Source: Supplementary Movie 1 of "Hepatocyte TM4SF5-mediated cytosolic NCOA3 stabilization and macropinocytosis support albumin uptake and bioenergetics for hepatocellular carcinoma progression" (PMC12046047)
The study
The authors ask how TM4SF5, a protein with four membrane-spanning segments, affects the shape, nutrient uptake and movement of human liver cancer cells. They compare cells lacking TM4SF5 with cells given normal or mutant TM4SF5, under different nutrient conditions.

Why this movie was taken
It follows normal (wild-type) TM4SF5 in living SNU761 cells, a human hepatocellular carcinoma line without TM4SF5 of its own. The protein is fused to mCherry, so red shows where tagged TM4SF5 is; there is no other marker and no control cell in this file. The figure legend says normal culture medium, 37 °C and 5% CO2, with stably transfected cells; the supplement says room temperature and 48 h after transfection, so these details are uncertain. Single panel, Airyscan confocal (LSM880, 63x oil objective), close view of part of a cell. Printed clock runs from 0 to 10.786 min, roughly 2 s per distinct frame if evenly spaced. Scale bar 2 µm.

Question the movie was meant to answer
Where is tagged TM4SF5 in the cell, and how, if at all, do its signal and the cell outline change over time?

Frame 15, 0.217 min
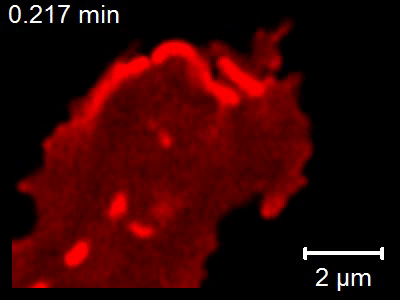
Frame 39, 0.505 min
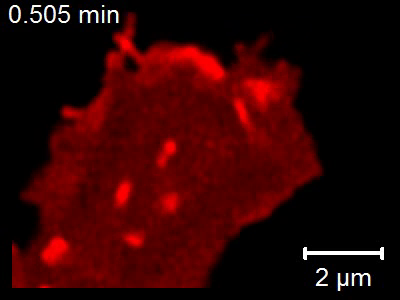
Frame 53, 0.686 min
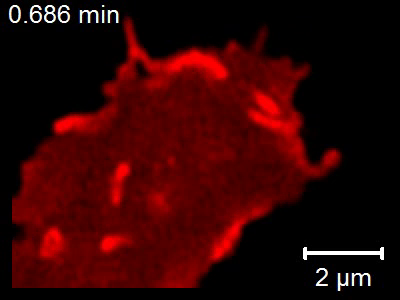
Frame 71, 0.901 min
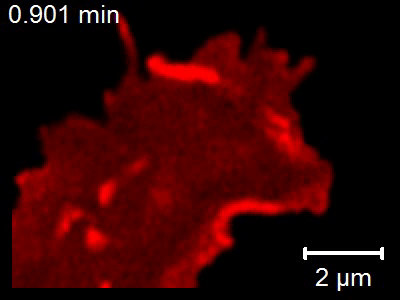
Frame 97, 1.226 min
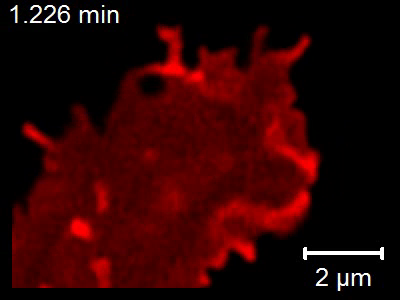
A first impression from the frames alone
Bright TM4SF5 ridges may be seams left where two pieces of the cell edge meet and a gap closes. Seen: several ridges lie where outside space was just enclosed or filled. The cleft at 0.2 min sits between two bright walls that later merge into a ridge. A bright strand borders a gap at 6.776 min and lies inside the lamella as a rod by 7.102 min. The rod lining the open notch at 8.332 min is internal once lamella fills the notch by 8.621 min. The apical gap at 8.943 min is followed by a short rod at about the same place at 9.231 min. Inference: the ridge could be an overlap or suture of two lamellar edges, with two to four membranes stacked, rather than a random ruffle or a TM4SF5 cluster. This would explain why ridges begin at concave edges and then sit inside the sheet. The notes treat gaps and ridges as mostly separate events.

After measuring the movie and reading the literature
Most bright ridges show no nearby gap closure
In one liver cancer cell, 37 of 51 bright bars inside the cell margin showed no recent gap closing beside them, and in the two clear examples where a gap did close the bar was already bright beforehand; what the bars are made of was not tested.

First, what could not be tested. There is no z-stack, membrane dye, actin label or second TM4SF5-mCherry movie, so the structure of the bright bars stays inferred and everything below comes from one cell. The three other movies use another probe at 15 s intervals and cannot test the idea.

The idea was that bright ridges inside the margin are seams left where two pieces of edge meet. Two of the four cited events are real as geometry. Near 6.7 min a projection swings across a notch and encloses a hole that fills in about 11 s, and the bar sweeps inward to become an internal rod. It was already 2.4 times sheet brightness with empty space behind it, and reached 4.3 times afterwards. Near 8.3 min a knob becomes a rod on a free edge, 3.7 times sheet brightness while the notch beyond it is empty; lamella then fills the notch and the rod later fades. In both, the bar came first.

The other two do not hold as described. At 0.2 min the walls touch but remain two bars for about 24 s of measurement. At 8.9-9.2 min the rod is a separate spot about 0.8 um from a hole that is still open at 9.231 min.

Across the film, 37 of 51 internal ridges had no nearby gap fill in the previous 19 s; 14 did, against 19 percent expected by position. Ordinary edge advance gave a similar excess, 25 against 15 percent. Gap-filled pixels became ridge-bright less often than advanced ones, 21 against 33 percent, but as often as old margin.

Several results go the other way. Four of seven sizeable holes became at least half ridge-bright within about 20 s, and a fifth was briefly one-third bright. Deep ridges exceed the position null at a shorter window, 21 against 8 percent, and the advance control was not run there. In 5 of 14 events no bright ridge was found close by before the first fill. Seams in single events are therefore not excluded.

The best reading, by inference, is ordinary folds and filopodia, some carried inward. Backward-folding ruffles, filopodia moving inward and merging and colliding ruffles are known, and folded membrane can mimic enrichment. The source paper calls this movie ruffle-like and prints the 8.37 min rod unmarked.

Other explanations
A. True seam or overlap of two edges. FOR: four of seven holes became bright; weak excess of ridges near gap fills, strongest for deep ridges. AGAINST: two of four cited events fail and the other two bars were bright before closure; gap-filled pixels are ridge-bright less often than advanced ones; ordinary advance gives an equal excess at the tested setting. About 0.12 as the main mechanism; about 0.35 that it occurs in at least one event.
B. TM4SF5 truly concentrated in the bars. FOR: 4-5x the sheet. AGAINST: folded membrane alone can mimic this (PMC6679585). Untested, no neutral membrane marker. About 0.1.
C. Macropinocytic cup closure. FOR: the paper links TM4SF5 to macropinocytosis, and spaces are enclosed. AGAINST: no persistent round vesicle demonstrated, no fluid marker. About 0.1.
D. Display, bleaching or repeated-frame artefact. AGAINST: bars move coherently over distinct frames, and frames were deduplicated and normalised. About 0.03.

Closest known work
Nearest: PMC11507850 (review, opened by passages): linear ruffles fold backward and wave toward the cell centre, near the periphery, within 1 min. Same: location, motion, timing. Differs: general review, no TM4SF5.
PMC2910478 (opened by passages): lateral filopodia move toward the cell body, merge, become actin arcs. Same: projections becoming internal bars, as in case 2. Differs: actin and myosin labels, other cells.
PMC8355319 (opened by passages): about 88 % of macropinosomes form when ruffles collide with nearby surface or ruffles. Same: folds meet and close a space. Differs: macrophages, 3D, sealing shown.
PMC6679585 (opened by passages): filopodia and folds mimic enrichment of membrane proteins. Differs: worm zygote.
PMC4167701: title and abstract only.
Left as new: only the single case-2 sequence of a projection bridging a notch and then becoming an internal bar in a TM4SF5 movie.

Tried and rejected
Seam test by pixels: opposite to prediction against ordinary advance, but about equal to old margin. It averages whole filled areas, so a very thin seam would be diluted.
Ridge shuffle test over nine window and depth settings: observed above null in all nine, p 0.007-0.22, four of nine below 0.05, uncorrected. Ridges that moved from edge to interior: 10 of 17 near a gap fill, against 41 % by position (p 0.10) and 40 % by time shift (p 0.07). The ordinary-advance control was run at one setting only (19 s, 0.45 um).
Positive control is mixed: the 0.45 um cut-off misses the case-2 bar, which lies nearer the edge, but catches the case-3 rod at frame 681.
Other limits: automatic tracks merge and split; closed footprints do not follow cell movement; mixed holes include small ones of 0.09 um2. No other movie could serve as control.

